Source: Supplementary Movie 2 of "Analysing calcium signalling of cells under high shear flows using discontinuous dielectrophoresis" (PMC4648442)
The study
The authors use dielectrophoresis (DEP), the motion of cells in a non-uniform electric field, to pattern suspended cells on glass in a microfluidic channel (500 µm wide, 80 µm high), then expose them to flow-induced shear stress.

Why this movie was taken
It is one of several operating conditions compared. HEK-293 cells, suspended in a low electrical conductivity (LEC) sucrose/dextrose buffer, were patterned with a 5 V peak-to-peak, 10 MHz signal for 120 s. The field was then switched off and the cells stayed in LEC. Flow was raised stepwise (in the protocol, every 3 min through 5, 10, 20, 40, 60 and 100 µl/min; 10 µl/min is 3.5 dyn/cm² and 60 µl/min is 21 dyn/cm²). Transmitted-light view, no fluorescent marker: the black horizontal bars are interdigitated gold/chrome microelectrodes, about 40 µm wide with 40 µm gaps; the small round objects are cells. The printed label gives the current flow rate. Scale bar 40 µm. Frame interval and playback speed are not stated.

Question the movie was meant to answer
How do the patterned cells behave as flow rate changes under this condition?

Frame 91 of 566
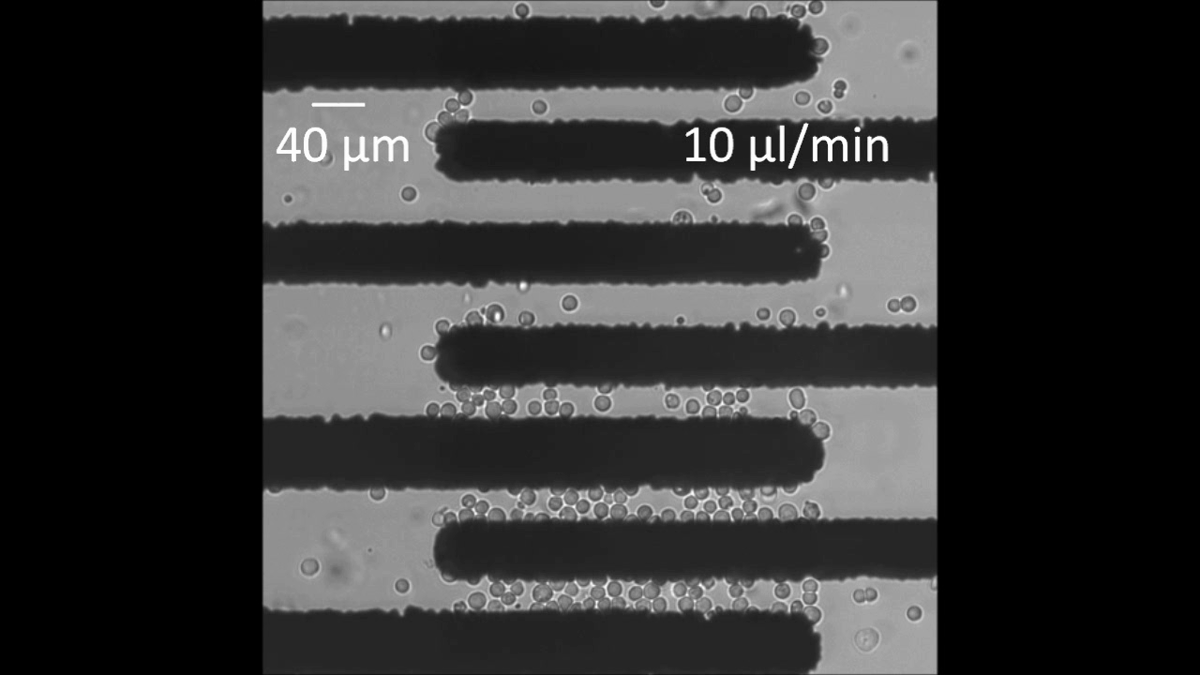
These HEK-293 cells, a human kidney-derived line, are rounded, suspended cells parked on glass with little time to build spread, integrin-based adhesions. The low-conductivity sugar buffer is what makes trapping possible: at 10 MHz the field penetrates the insulating membrane, and the ion-rich cytoplasm polarises more than the medium, so intact cells are drawn to the strongest field at electrode edges and tips (positive DEP). Induced dipoles also draw neighbouring cells together.

The pattern still carries that signature. Cells line the facing edges, cap several tips and pack the lower gaps between overlapping electrodes, while the upper gaps hold few; this may reflect uneven loading or earlier loss, which one frame cannot separate. Cells on top of the opaque metal would be hidden.

With the field off, the label reads 10 µl/min, about 3.5 dyn/cm². Retention must now come from contact with glass, metal or other cells, probably weak non-specific adhesion. Nearly all the cells remain round, with no obvious spreading. A pale, enlarged cell away from the electrodes may be damaged; a leaky membrane would weaken its DEP response. Bright, blurred bodies may be unattached material above the glass. The coming flow steps test whether these contacts outlast rising drag.

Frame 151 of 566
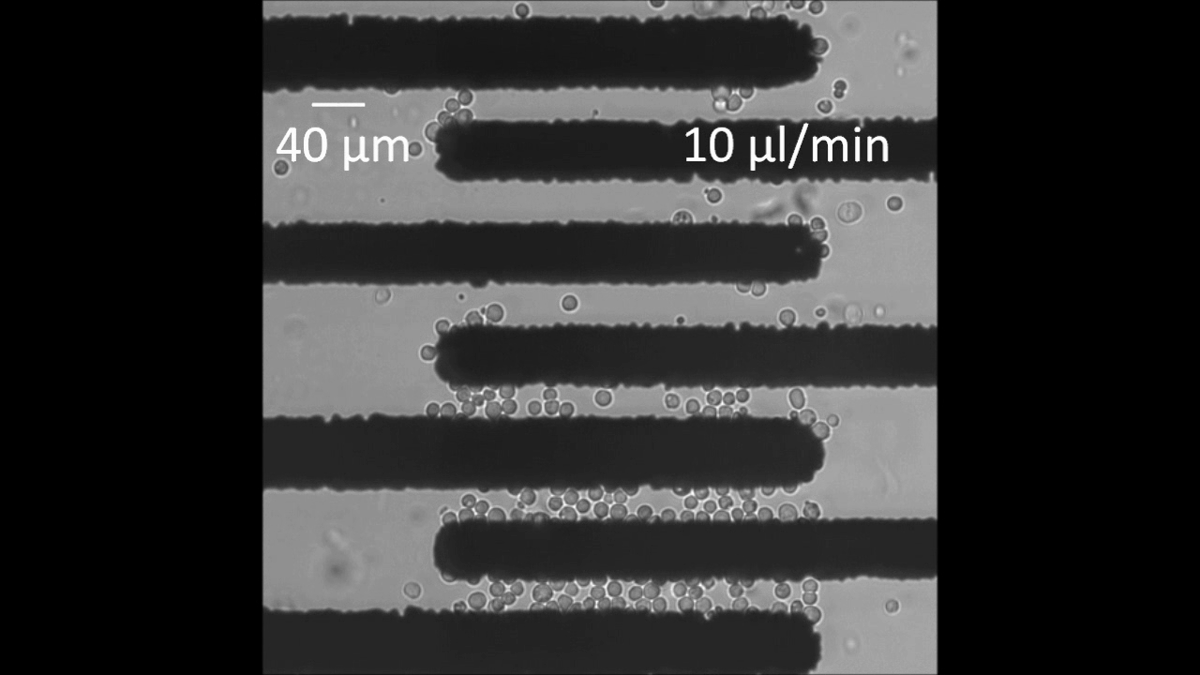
Two populations now separate: captured HEK-293 cells hold fast at 10 µl/min, while unattached cells travel past them. The packed gaps and most edge and tip cells keep the same positions and round outlines, so their contacts withstand this drag without the field. That suggests passive sticking to the surface or to neighbours is enough here; nothing shows spreading or cytoskeletal remodelling. One cell in the middle gap is an exception: it creeps about 3–4 µm downstream, toward the next electrode edge, so its contact slips rather than breaks.

Free single cells and doublets cross the electrodes from the crowded gaps toward the sparse ones. One doublet turns but stays joined throughout its transit, so its cell-cell contact survives the flow. The pale, enlarged cell also drifts steadily downstream, correcting my earlier impression that it and some other isolated cells were parked.

This direction makes uneven loading more likely: if loading ran the same way, upstream electrodes would have caught cells first. The passing cells could be residual suspension or cells detached upstream; their origin lies outside the view.

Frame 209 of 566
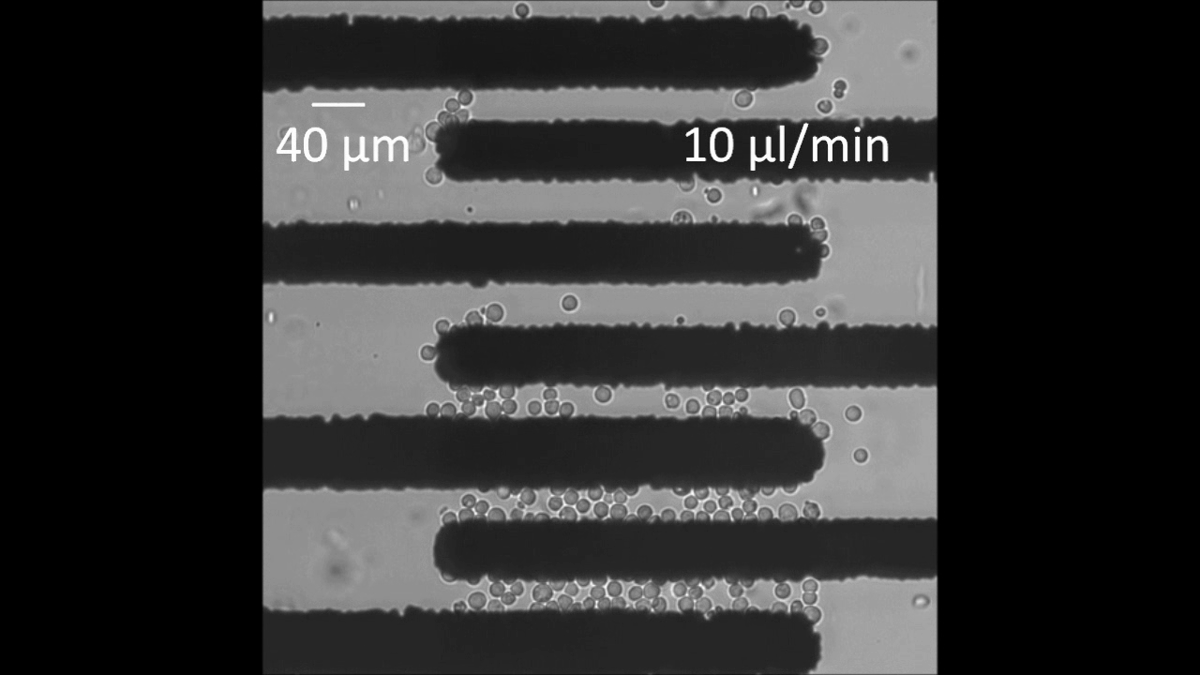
Captured HEK-293 cells mostly still hold against 10 µl/min, and close encounters with drifting cells do not visibly add to the pattern. One cell passes over a cluster in a packed gap, and two others, one of them pale and enlarged, come close to an electrode-tip cell; all move on, and the residents keep their positions. With the field off, nothing draws passing cells in, and a brief encounter is probably too short for sticking. DEP seems to have supplied the sustained contact that let weak adhesion form. One cell newly touching another tip may simply be passing.

Attachment is not all-or-none. In a sparse upper gap, a touching pair sits still until two drifting cells run into it; the pair then slides together along the electrode edge by roughly half a cell diameter, about 7 µm, and its smaller member slips largely out of sight at the metal. The collision probably loosened a weak contact that the flow then dragged, while the cell–cell contact held. The lone cell in the middle gap also keeps creeping downstream, by about 3 µm more, and slows as it reaches the metal. By contrast, the doublet beyond the electrode tip has stayed in place, so some contacts outside the electrode gaps are also firm. The cells remain round, with no sign of spreading.

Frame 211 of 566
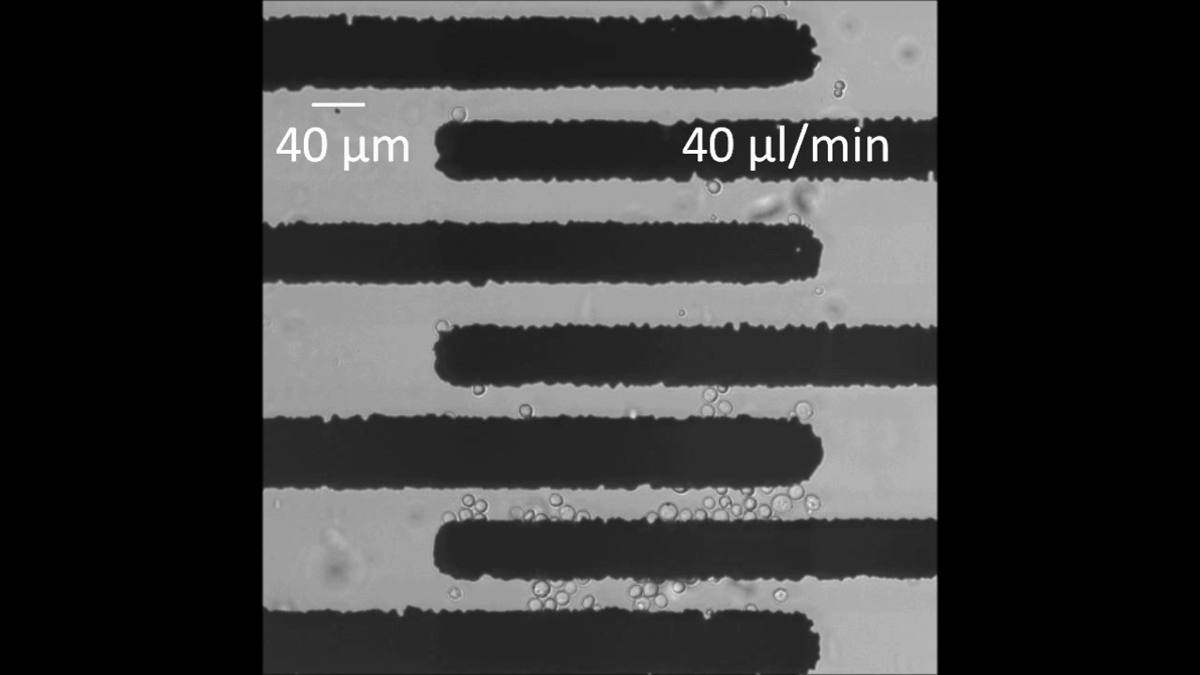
Many HEK-293 contacts that held at 10 µl/min have failed by this point, where the label reads 40 µl/min, about 14 dyn/cm² if stress scales with flow. The true flow is uncertain. The movie cuts straight to this clip, and the companion movies go from 10 to 20 µl/min at the same point, so this may really be the 20 µl/min step, about 7 dyn/cm². The detachment itself was not shown, so its speed and order are unknown.

The sparse upper gaps and electrode tips are almost stripped, and the middle gap keeps only a few cells. The two packed gaps retain patches, some in their former arrangement: roughly 30 of about 45 cells in one, but fewer than 20 of a similar number in the most upstream gap. Neighbours may shelter or brace one another there, though these gaps also began with more cells. Crowding is not essential: the doublet beyond the tip persists, suggesting adhesion varies from cell to cell. Losing whole groups suggests cell–surface contact is often the weak link.

Remaining cells are still round, with no spreading. They look paler with thinner outlines, but the electrode edges sharpen and the background brightens at the same cut, so a change of focus and illumination explains most of this and it is not evidence of swelling or damage.

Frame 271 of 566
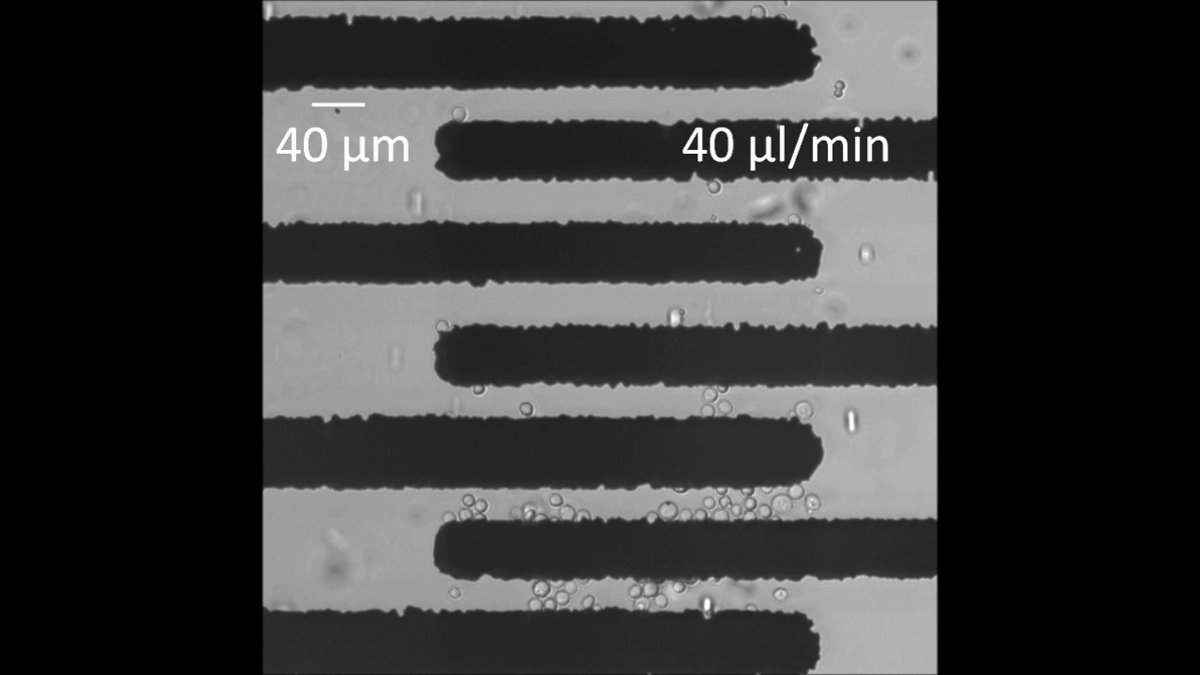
The remaining HEK-293 cells now form a nearly stable, adherent fraction at the labelled 40 µl/min. The edge and tip cells, the doublet and the patches in the packed gaps keep their places, with no detachment. A lone cell in the middle gap creeps about 1–2 µm downstream, so not every contact is locked. The survivors' adhesion is enough for the present drag over the time shown. The heavy losses happened off camera before this clip, so they could have come at a flow increase or during an unseen hold, and a short quiet clip cannot exclude slow shedding over minutes.

Free cells or other suspended bodies still cross the field, now as short streaks along the flow, at most about 16 µm long for the bright ones. Motion during each exposure probably causes this elongation, so it does not show cell deformation. Since the residents stay put, this traffic probably comes from upstream, and none of it visibly sticks.

The residents remain round, without spreading or alignment, and their outlines do not change further, so nothing here points to ongoing swelling or damage.

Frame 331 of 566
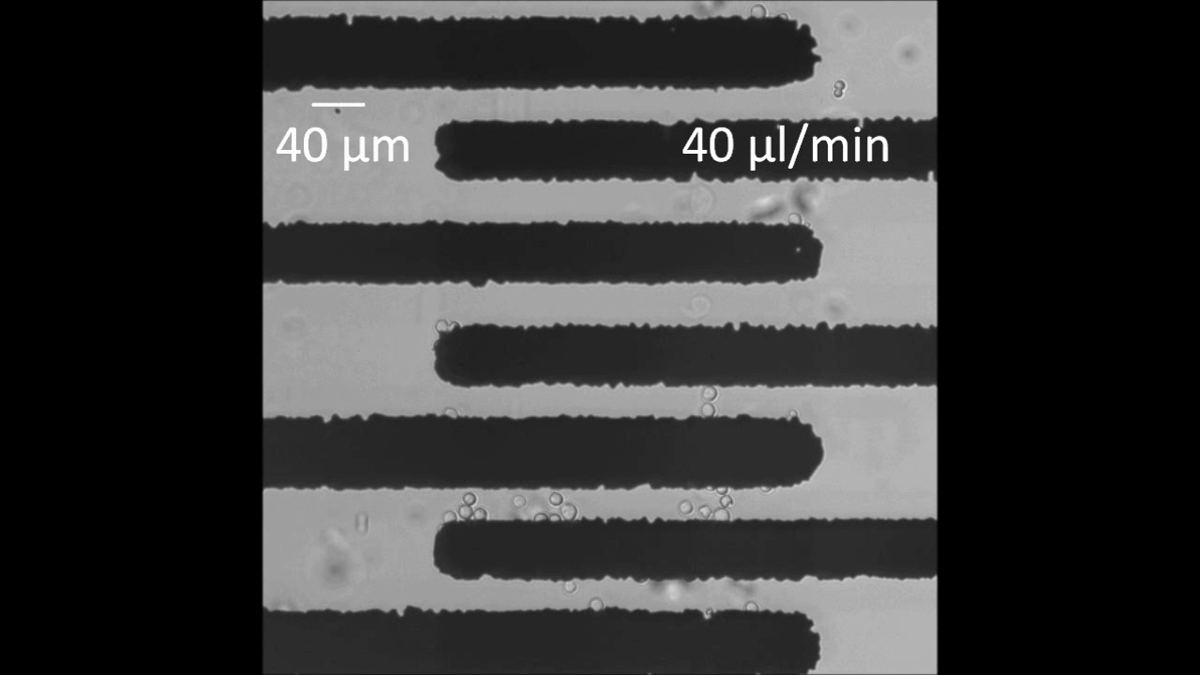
The adherent HEK-293 population is thinned a second time, and again the loss itself is not shown. Residents stay attached for almost the whole interval, apart from a micrometre or so of creep in a few; then many are gone from one frame to the next. The change falls exactly where one clip is joined to another, so unseen time, and possibly a flow increase, separates the two views. The label reads 40 µl/min on both sides, but the companion movies have 20 before this join and 40 after it, so the earlier clip may be mislabelled. A flow step from 20 to 40 µl/min would explain the loss; detachment during an unseen hold remains possible.

Crowding did not guarantee protection. The most upstream packed gap falls from nearly 20 cells to three or four, while the next keeps an almost unchanged patch at one end and loses most of the other. The doublet and a touching pair in the middle gap persist, so adhesion probably varies locally and between cells. A few cells occupy new edge or tip sites, perhaps slipped or re-caught by contact. Some survivors in the thinned patch look angular, possibly damaged, but there is no clear spreading.

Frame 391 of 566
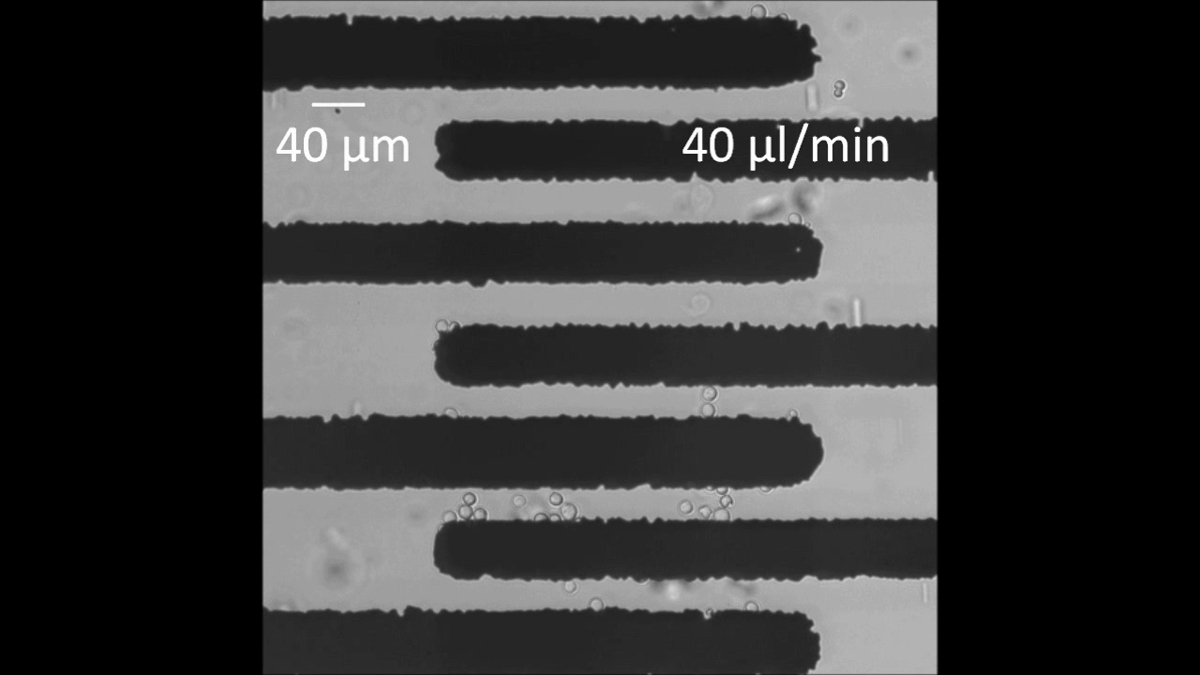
The HEK-293 survivors form another stable adherent fraction at the labelled 40 µl/min, with no loss, sliding or rolling. The tip cells, the doublet, the middle-gap pair and the thinned patches all keep their places to within about half a micrometre. Suspended bodies now leave streaks up to about 30 µm long, nearly twice those of the previous clip under the same label. If the exposure was unchanged, the flow has roughly doubled, which supports the earlier clip being the 20 µl/min step and makes higher drag the likely cause of the thinning. The quiet shown here is only a short sample, so it does not rule out bonds failing gradually over the unseen minutes.

Contact with passing material does not dislodge the residents. One body passes close beside the middle-gap pair, and both cells stay put. None of the passing bodies visibly sticks.

The residents remain mostly round, and the angular cells look unchanged, so retention shows no sign of being strengthened by spreading.

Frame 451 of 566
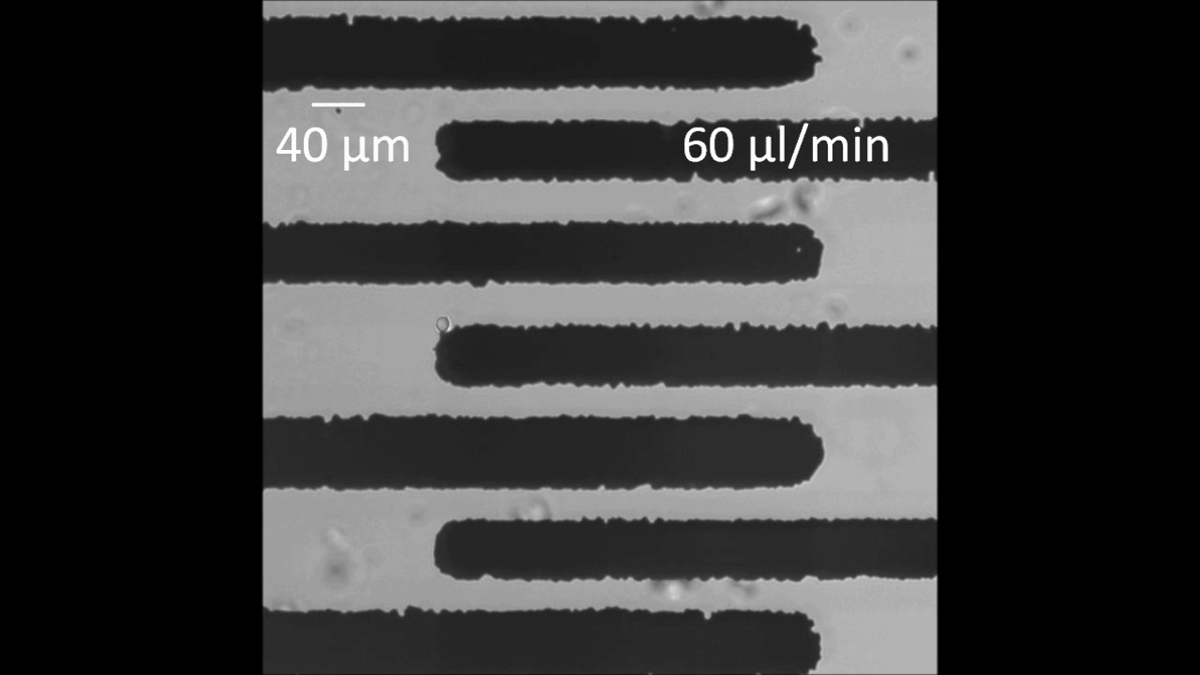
The adherent HEK-293 pattern has all but collapsed by the 60 µl/min step, about 21 dyn/cm². Through the rest of the 40 µl/min clip every resident held its place; in the first frame of the 60 µl/min clip only one visible cell is left. The detachment falls in the cut between the clips, so its speed and order are unknown. Loss coming with a higher flow fits adhesion failing as force rises, but slow failure during the unseen time cannot be excluded.

Neither crowding nor cell pairing was protective: both packed patches, the middle-gap pair and the long-lived doublet are gone. The survivor sits at an electrode tip where two cells had touched. It is probably the member of that pair that has held this site since 10 µl/min, now sitting about 2 µm farther downstream and drawn slightly toward the metal, as if tethered by an unusually strong contact. It is otherwise round. Sugar buffer, probably poor in the divalent ions that integrins and cadherins need, would not favour firmer adhesion.

Several blurred bodies remain fixed, so my early idea that they were unattached looks wrong; they probably lie on another surface.

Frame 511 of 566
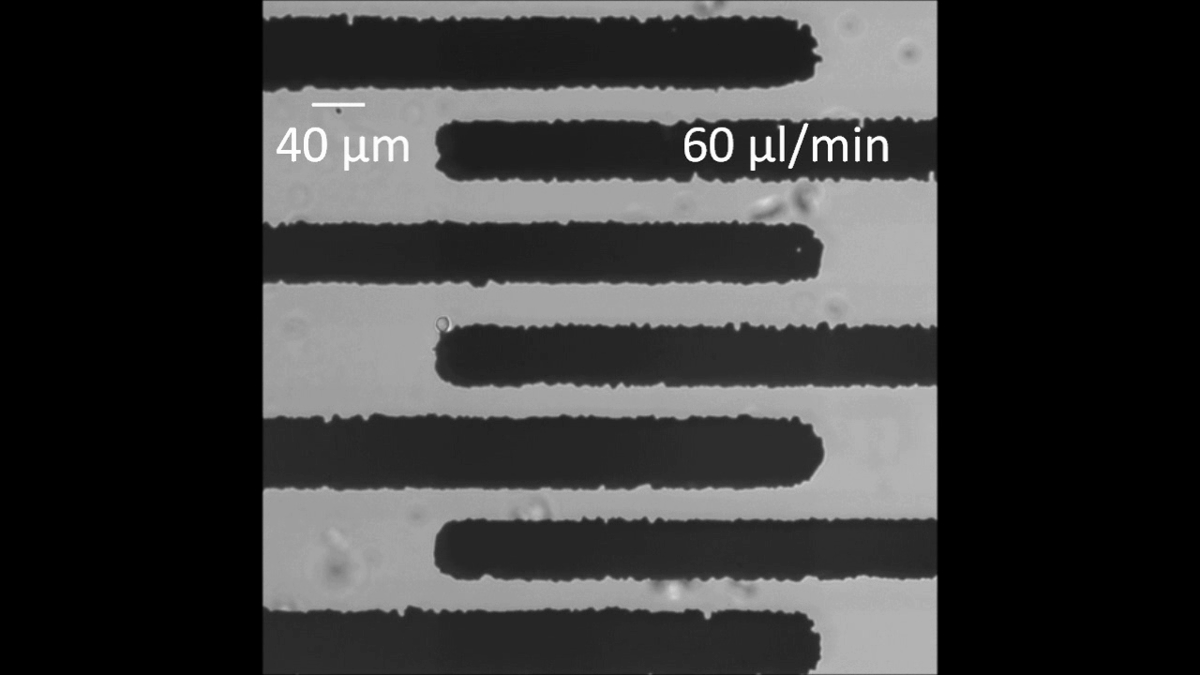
The adherent HEK-293 population is now a single cell, and it holds through this whole stretch at 60 µl/min. It keeps its place at the electrode tip with no visible sliding or rolling, and stays round with no spreading. For a rigid sphere about 11 µm across touching a wall, 21 dyn/cm² would give a drag of roughly 2 nN, so this contact probably bears a nanonewton-scale load that the others could not. A local surface irregularity at the ragged metal edge could help wedge it, but one cell cannot show that the site matters. Its persistence fits a spread of adhesion strengths between cells; it says little about whether the lost cells failed at once on the flow step or gradually, since their loss was not filmed.

Faint streaks along the flow show that some suspended material still passes, blurred by its speed, but nothing visibly recolonises the emptied edges. With the field off and the drag high, the pattern has no visible means of rebuilding. One intact outline does not establish that the survivor is healthy.

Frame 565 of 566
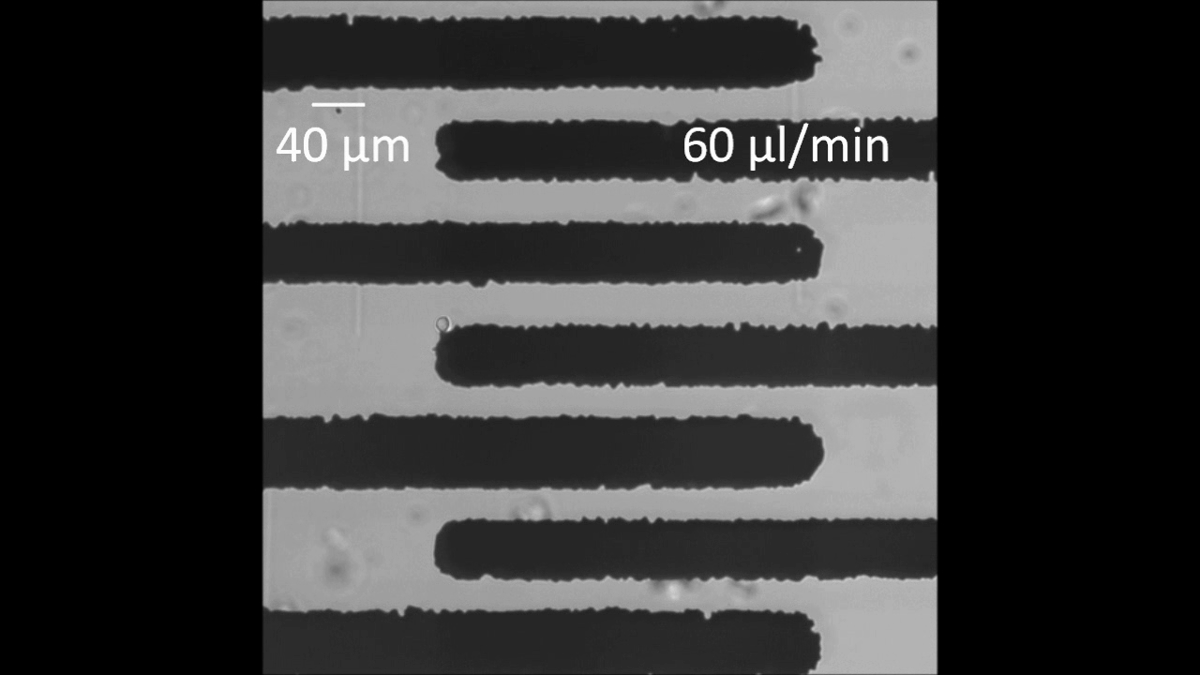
The last HEK-293 cell still holds at 60 µl/min, keeping its place at the electrode tip and its round outline, so nothing suggests that it is creeping, peeling or spreading. No lost site is refilled. Suspended cells or debris still pass, one as a streak nearly 200 µm long, which fits transport at many millimetres per second if the exposure lasts some milliseconds. At that speed, a passing cell would have almost no time to form a bond without DEP to hold it at the edge.

Across the movie, the pattern tolerated 10 µl/min, thinned heavily in the first clip labelled 40, which was probably 20 µl/min, thinned again in the second, and lost all but one cell by 60. The adhesion left once the field was off therefore varied widely between cells, and was mostly too weak for about 21 dyn/cm². Short contact time and the sugar buffer probably both limited it, but this movie alone cannot separate them. The 100 µl/min step is not shown, so the survivor's limit remains unknown.

